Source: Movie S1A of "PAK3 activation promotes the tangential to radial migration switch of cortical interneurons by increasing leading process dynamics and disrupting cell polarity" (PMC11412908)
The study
The authors electroporate explants of embryonic day 13.5 mouse medial ganglionic eminence (MGE), where cortical interneurons are born, with eGFP or with PAK3 variants of altered kinase activity, and follow the migrating cells in culture and in brain slices.

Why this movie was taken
It is part of the description of leading process and growth cone behaviour in co-culture, where MGE cells leave their explant and migrate on a flat layer of unlabelled dissociated cortical cells. The main text cites it for control cells, so the cell presumably expresses eGFP alone; the movie legend does not name the construct. Left: greyscale fluorescence of a migrating interneuron. Right: a scheme (dendrogram) drawn by the authors to record changes at the neurite branch ends over time; arrowheads mark migrating growth cones, bars collapse, yellow branches splitting. The scheme is their annotation, not image data. Frames are 3 min apart, for 1 h. No scale bar is given.

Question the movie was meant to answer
How do the growth cones and branches of the leading process change over time as an interneuron migrates?

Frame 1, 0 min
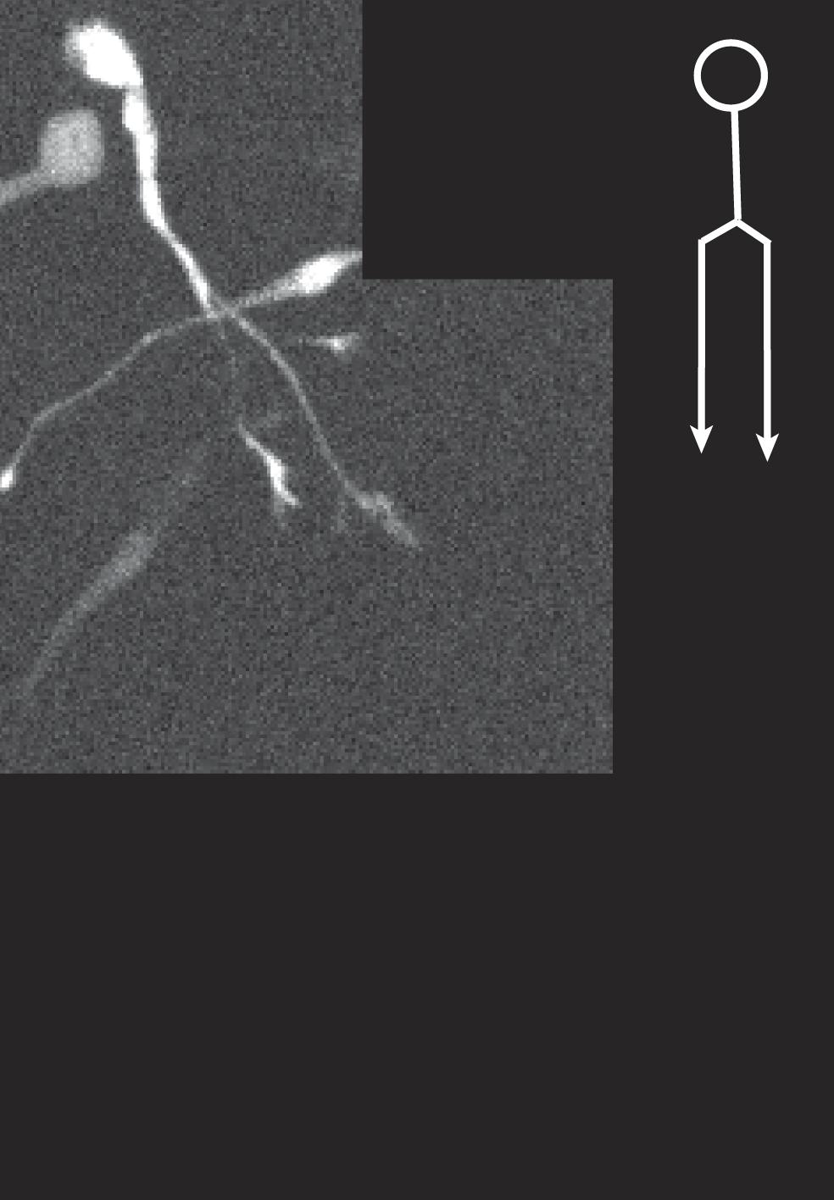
An embryonic cortical interneuron is migrating here over a layer of unlabelled cortical cells, with eGFP (presumably expressed alone) filling its soma and neurites. In such cells, known from other work, a leading process explores ahead of the soma. Actin-driven growth cones at its tips extend, split or collapse while microtubules support the shafts, and the nucleus then advances in jumps, pulled and pushed by cytoskeletal motors. Choosing among branches sets direction: one is kept, others are withdrawn. PAK3, a kinase acting downstream of Rac and Cdc42 on actin, could tune this balance, so the control cell provides the baseline for branch behaviour.

At the start, the interneuron is polarised and already branched. Its rounded soma lies at the rear, and a thick leading process with a swelling just ahead of the soma tapers to a fork. One branch is a longer, clearly traceable shaft ending in a spread growth cone with fine side projections. The other is so thin that it nearly fades before a bright, forked growth cone. The authors score both tips as migrating, but one frame cannot show movement. Another labelled neuron's process crosses at the fork, so the branch assignment there relies partly on their scheme.

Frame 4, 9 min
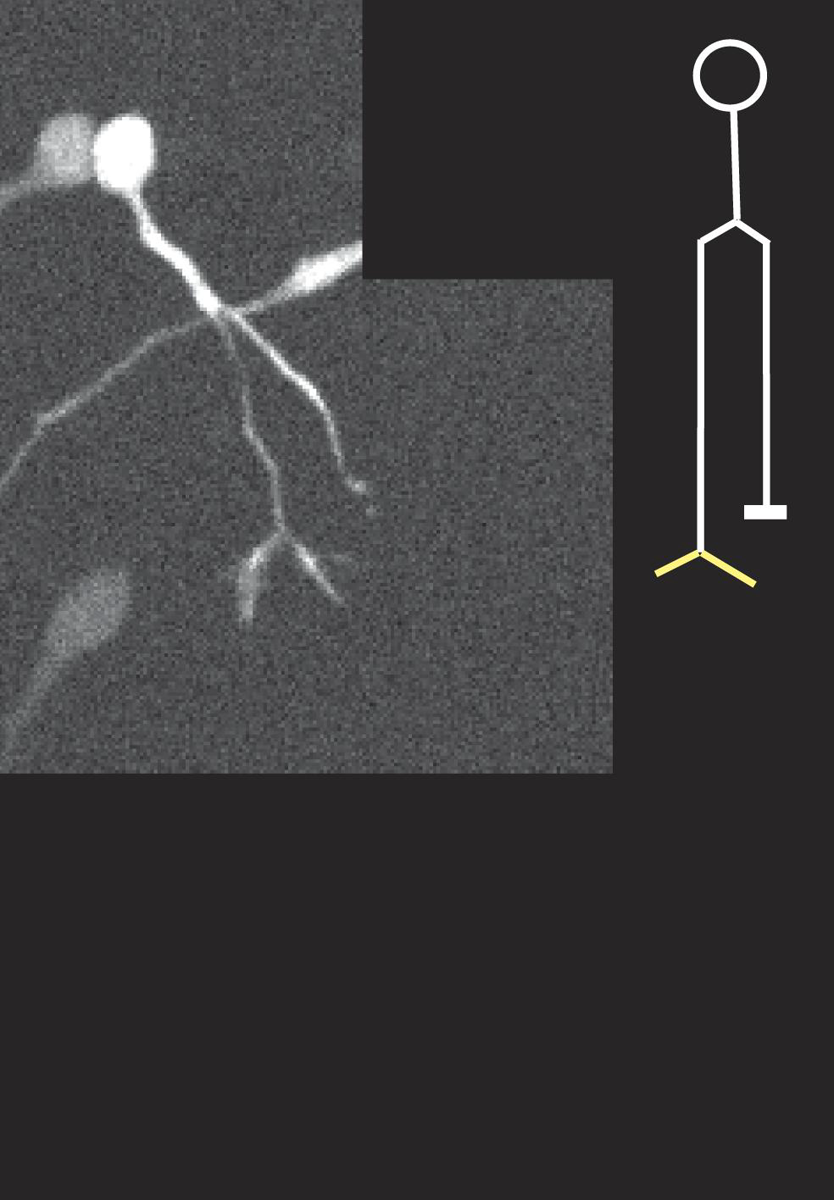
The interneuron completes a fast forward step of its soma while its two branches take opposite courses. The soma merges with the swelling ahead of it by 3 min, rounds up by 6 min and then barely advances, a burst typical of nucleokinesis. In such cells, known from other work, the swelling holds the centrosome and Golgi (PMC4522564); actomyosin contraction behind the nucleus and microtubule-based pulling in front (PMC7642122) probably drove the step.

The thin branch keeps growing. Its growth cone spreads into a broad lamella at 3 min, becomes two-lobed at 6 min and by 9 min has split into two diverging arms, suggesting that actin protrusion persisted at both edges while the centre stalled. Its shaft traces faintly to the fork from 3 min, supporting the authors' branch assignment.

The other growth cone has lost its spread by 3 min and is a small knob from 6 min, when the authors score collapse; its tip keeps pulling back to 9 min. Its shaft brightens about twofold, perhaps from cytoplasm returning from the tip or pushed forward by the soma. A short, unscored process beside this shaft draws in toward it by 3 min and is gone by 6 min, possibly an earlier side branch being withdrawn. Neither main branch is eliminated yet.

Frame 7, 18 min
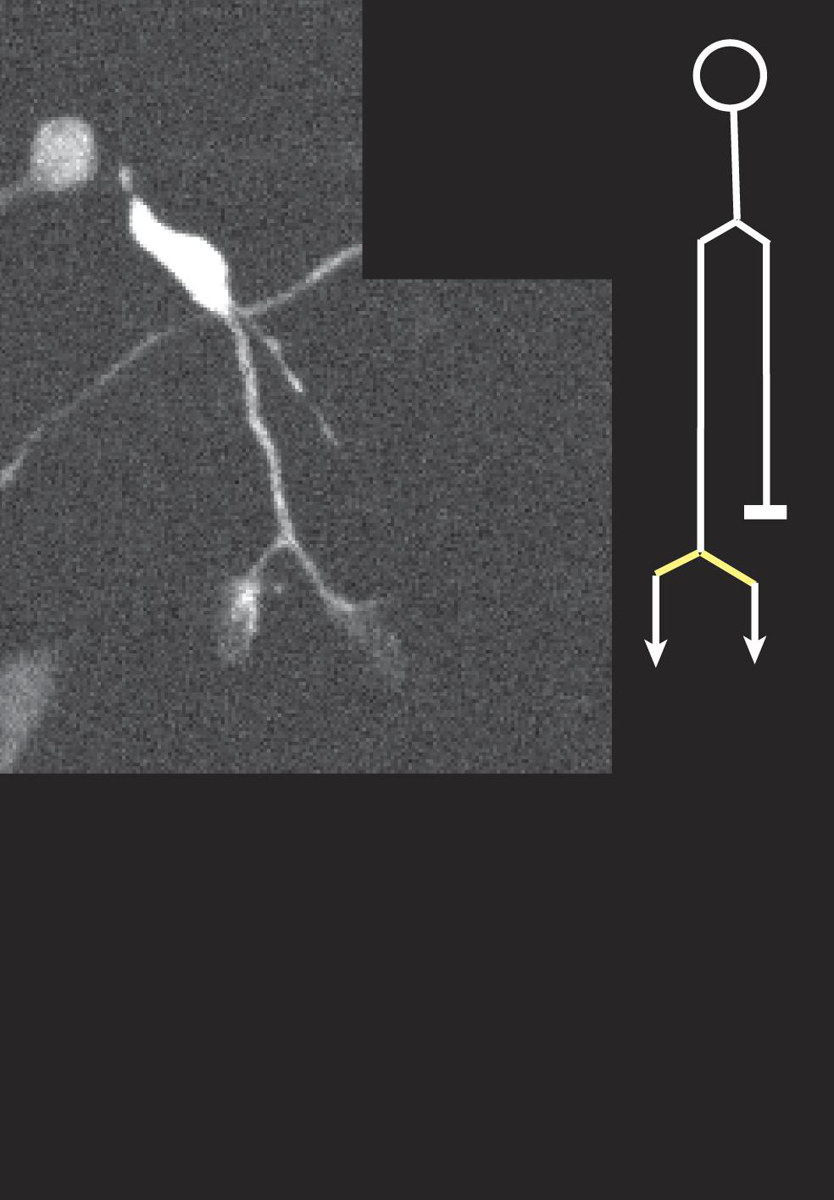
The interneuron makes a second forward jump while the branch with the collapsed growth cone loses ground to its sibling. The soma hardly moves until 12 min, stretches into a teardrop by 15 min, then slides quickly to just behind the fork by 18 min. Its bulk is at the front and its rear tapers to a thin remnant, which fits actomyosin squeezing from behind, though neither nucleus nor myosin is labelled.

The collapsed branch straightens at 12 min, as if under tension, then shortens sharply by 15 min. At 18 min it is beaded and faint, but a fine thread reaches farther out, so withdrawal is not steady or complete. The sibling shaft brightens and thickens, probably as cytoplasm is redirected into it. The dimming branch argues against soma advance simply pushing cytoplasm into both.

The new split holds in place while both daughter growth cones remodel: one fans sideways at 15 min then narrows; the other spreads and advances by 18 min. Neither has yet won.

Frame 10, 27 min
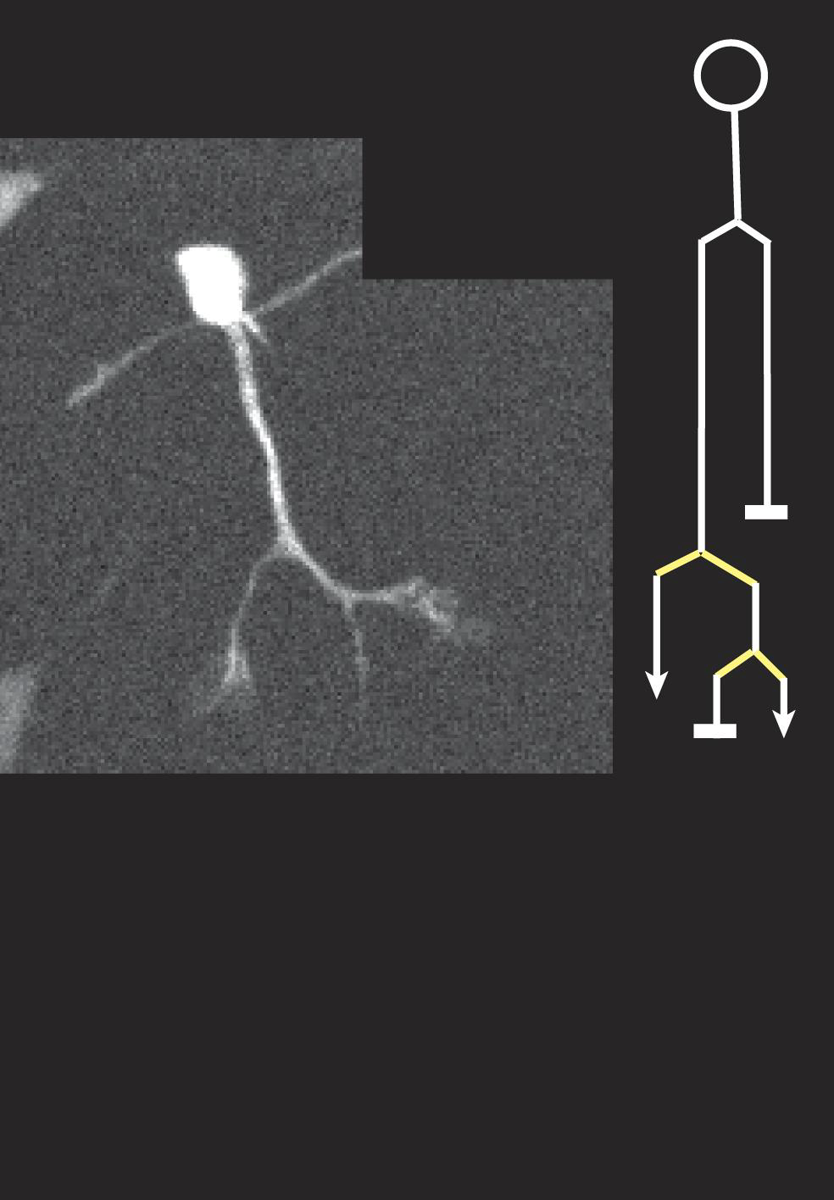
The interneuron finishes its second jump by drawing in its rear, and commits to the side of its fork that began as the thinner branch. Between 18 and 24 min the trailing cytoplasm shrinks to a thread and disappears while the front of the soma hardly moves, consistent with actomyosin squeezing at the back. The soma then stays parked at the old fork.

The losing branch sheds its outer thread by 21 min, draws its bright bead back toward the soma by 24 min, and is a short stub by 27 min. Its withdrawal is now nearly complete, while the surviving shaft thickens and brightens, supporting redirection of cytoplasm.

Further ahead, one daughter lengthens on a thin shaft and fans out by 27 min. The other first pulls back compactly, spreads broadly sideways by 24 min, when the authors score a split, and has two separate arms by 27 min: one advances with a ruffled growth cone, while its twin is a faint thread scored as collapsed. Growth cone splitting again creates the choices, probably through actin protrusion persisting at separate edges.

The neighbour's process that crosses at the old fork also withdraws on one side, its free end coming into view by 27 min.

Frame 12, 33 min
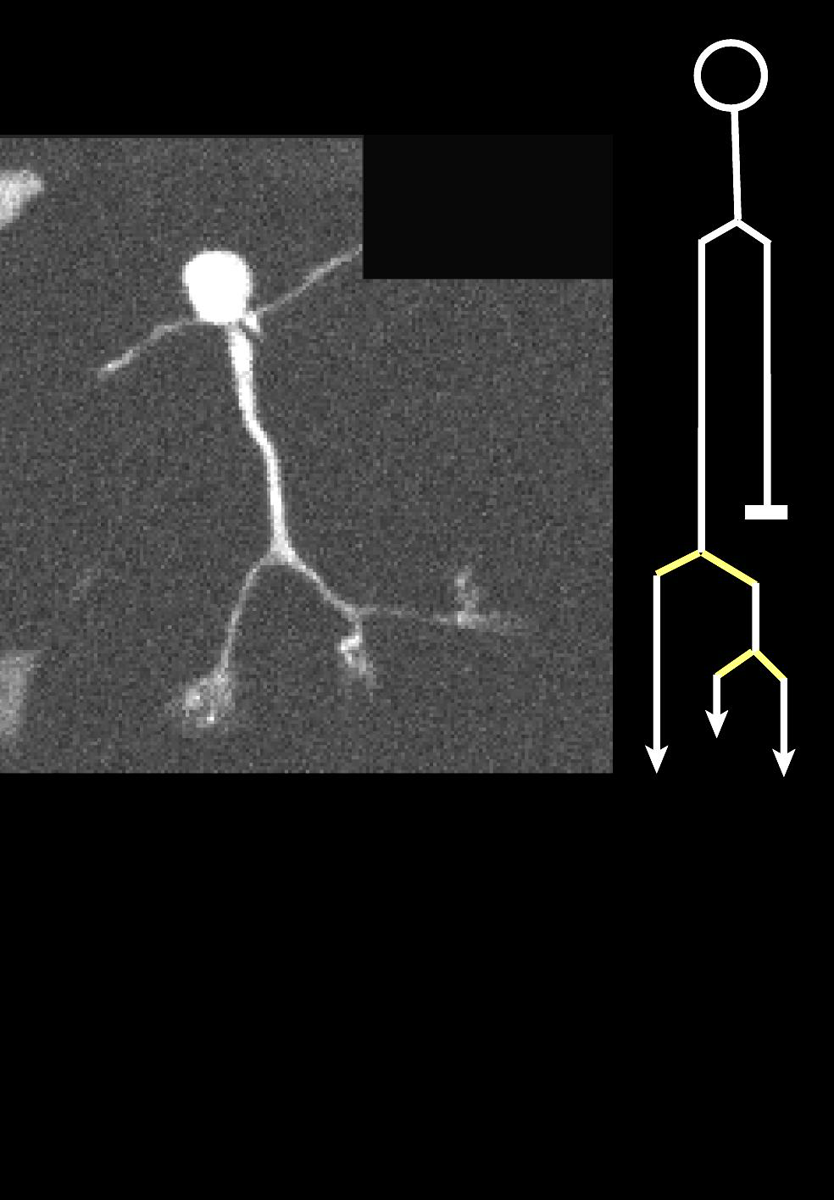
The interneuron pauses its soma and keeps three growth cones exploring, with no winner yet. The soma stays at the old fork and rounds up, while the leading shaft just ahead of it thickens by 33 min. This could be a new swelling forming before another jump, though neither centrosome nor Golgi is labelled.

The thread scored as collapsed at 27 min recovers: it rebuilds a small, faint growth cone by 30 min, which pulls back slightly into a brighter, kinked one by 33 min. Collapse is therefore reversible here, probably because actin protrusion restarts on a shaft that was never dismantled. Its twin gathers its growth cone toward the front by 30 min, leaving a thin, drawn-out shaft although the leading edge itself gains little. By 33 min it sends one arm sideways and another forward, a possible new split that the authors do not score.

The older daughter narrows as its tip advances by 30 min, then spreads sideways into a ruffled growth cone by 33 min with little further reach. Its shaft brightens while the competing stem dims only slightly, so a shift of cytoplasm toward the older side is possible but not clear. The losing stub briefly extends a fine thread but regains no branch.

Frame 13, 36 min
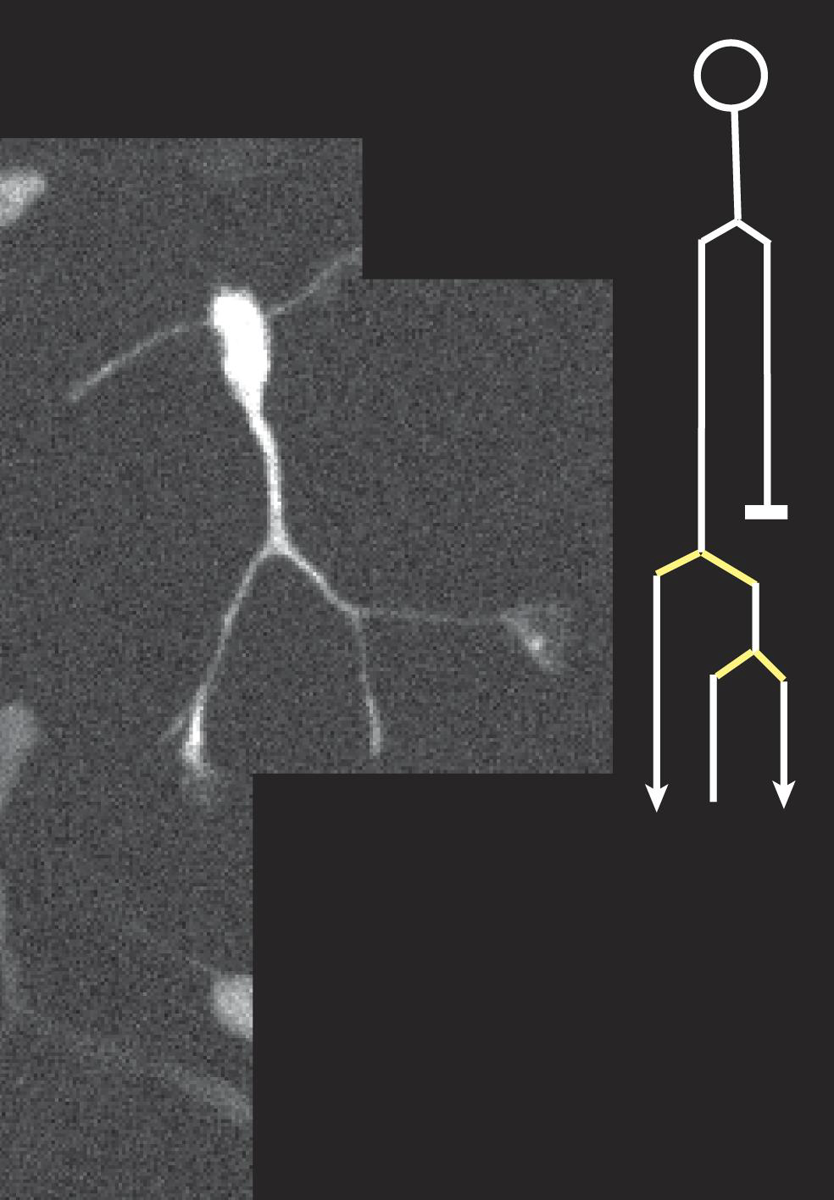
The interneuron begins a third forward jump and keeps all three growth cones. Its soma stretches into a teardrop and pours into the shaft that had thickened at 33 min, which supports that thickening being a swelling that prepares nucleokinesis. The losing stub is no longer visible, probably absorbed as the soma passes. The crossing process is not carried forward with the soma, which supports its belonging to another cell; its free end extends again after its earlier withdrawal.

Ahead, growth cones change from spreading to elongating. The older daughter's ruffled growth cone narrows into a bright shaft with a faint lamella in front, leaving a side thread, as expected if microtubules consolidate behind renewed actin protrusion. The recovered thread loses its kink and extends by about a soma diameter to a slender tip, which the authors leave unmarked. Its twin drops the sideways arm and forms one fan that turns forward, so the possible split at 33 min was only a transient protrusion, agreeing with their not scoring it.

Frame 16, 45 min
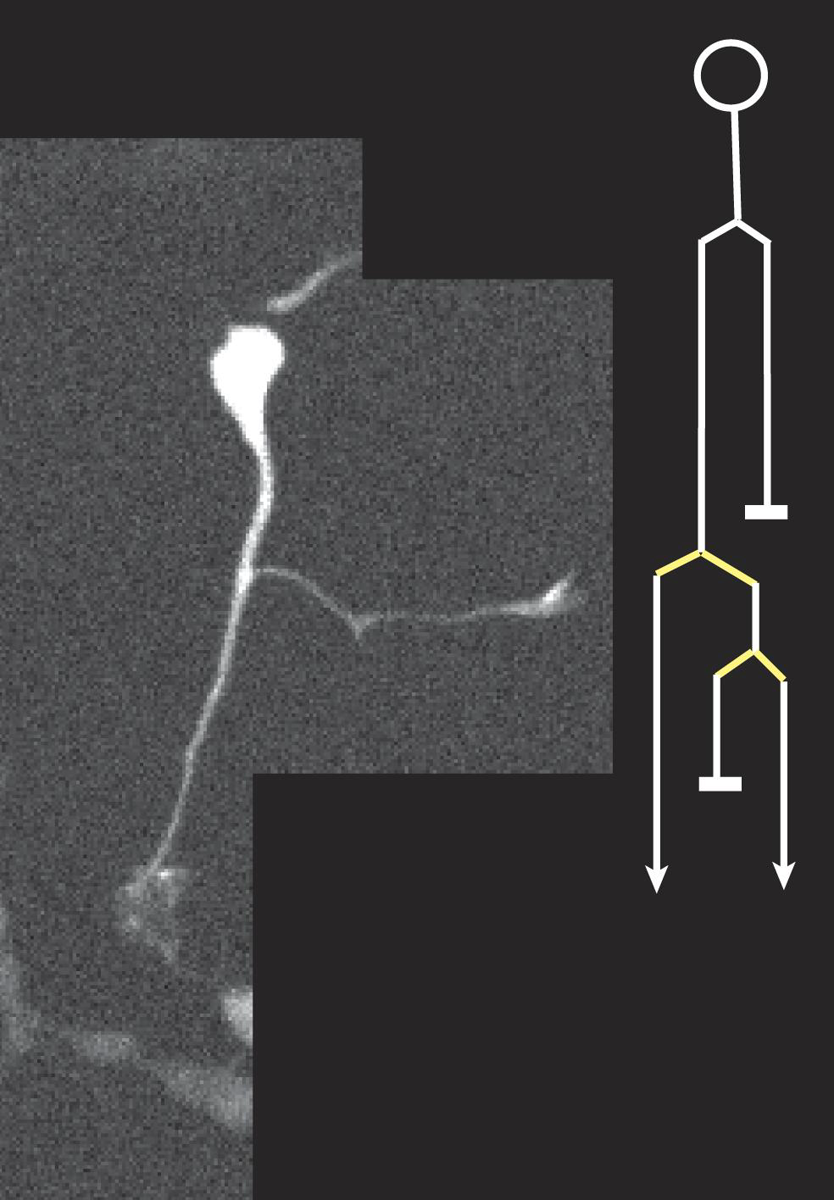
The interneuron begins to commit its leading process to the older daughter, making its sibling a side branch. The older growth cone keeps advancing, spreading with finger-like protrusions at 39 min, compacting at 42 min and spreading again by 45 min. Its shaft thickens, and by 42 min the fork has shifted to put it in line with the main shaft. The competing stem thins and curves, suggesting that tension and cytoplasm now favour the older side.

The recovered thread shortens at 39 min, when the authors score collapse, and is only a stub from 42 min, so its recovery was temporary. Its twin survives, condensing from a splayed fan to a bright, narrow tip that gains little ground.

The soma draws in its rear and rounds up by 39 min, then stays nearly parked; its lengthening front cone may prepare another jump. The neighbour's crossing process, touched by a short spur from the soma's rear at 39 and 42 min, has lost one whole side by 45 min, probably through further withdrawal of its free end.

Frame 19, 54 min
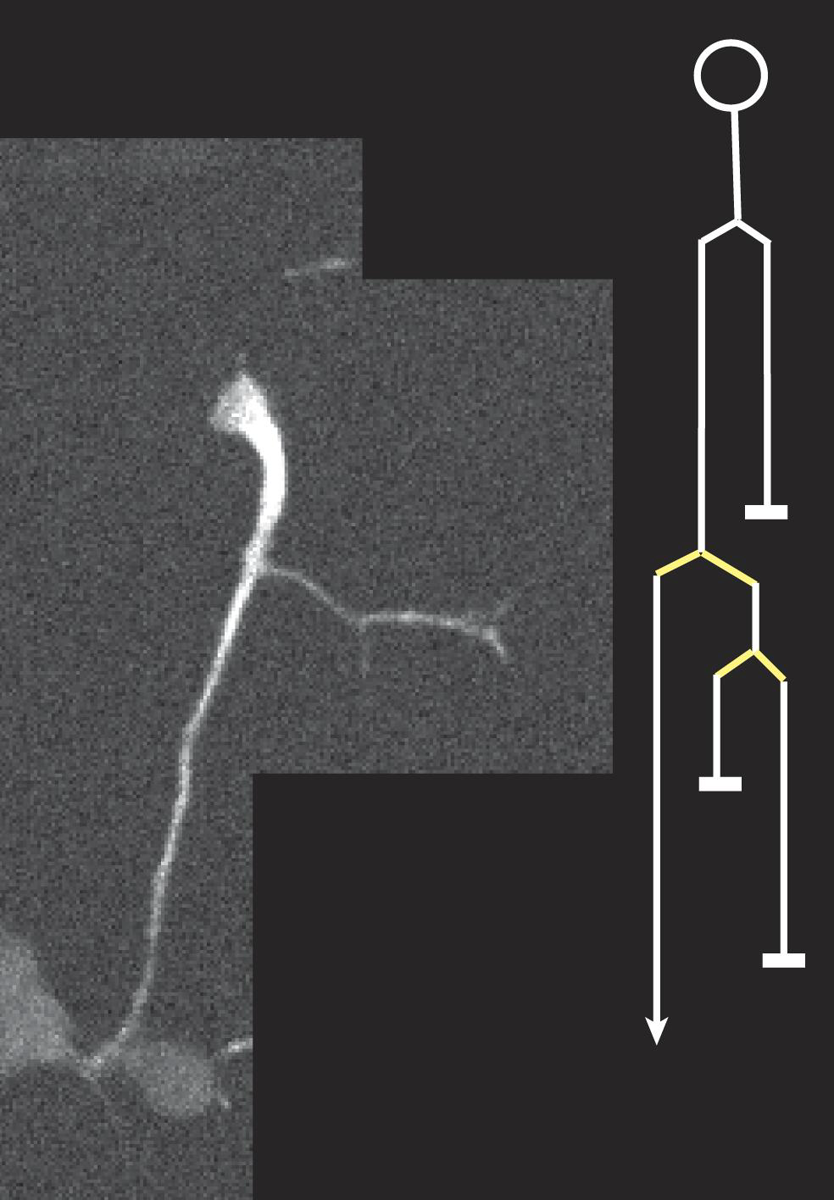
The interneuron starts a fourth forward jump, turns its leading growth cone and lets its side branch collapse. Its soma stays parked until 48 min. By 51 min cytoplasm pours into the shaft ahead, and by 54 min this swollen shaft outshines the shrunken, angular soma. This supports the lengthening front cone at 45 min having prepared the jump. The soma's rear has advanced by only about three quarters of a soma diameter. The dimmer rear could mean thinning as cytoplasm leaves or a focus change.

The side branch buckles at 48 min as its tip bends over, suggesting lost adhesion or tension. Its bright swelling then draws back, leaving a thin distal thread at 51 min and a shorter, finely forked end at 54 min, when the authors score collapse. A thread regrows at the old stub, so some protrusion persists.

The leading branch consolidates steadily, its shaft thickening and its straight part lengthening, probably as microtubules fill it. Its fan narrows by 48 min into strands, one of which appears to reach toward a bright neighbour. By 51 min the tip has turned to the opposite side, and from there to 54 min it mainly moves sideways into the gap between two other labelled cells. This could be a steering response to contact, but overlap with neighbouring processes leaves contact unproven.

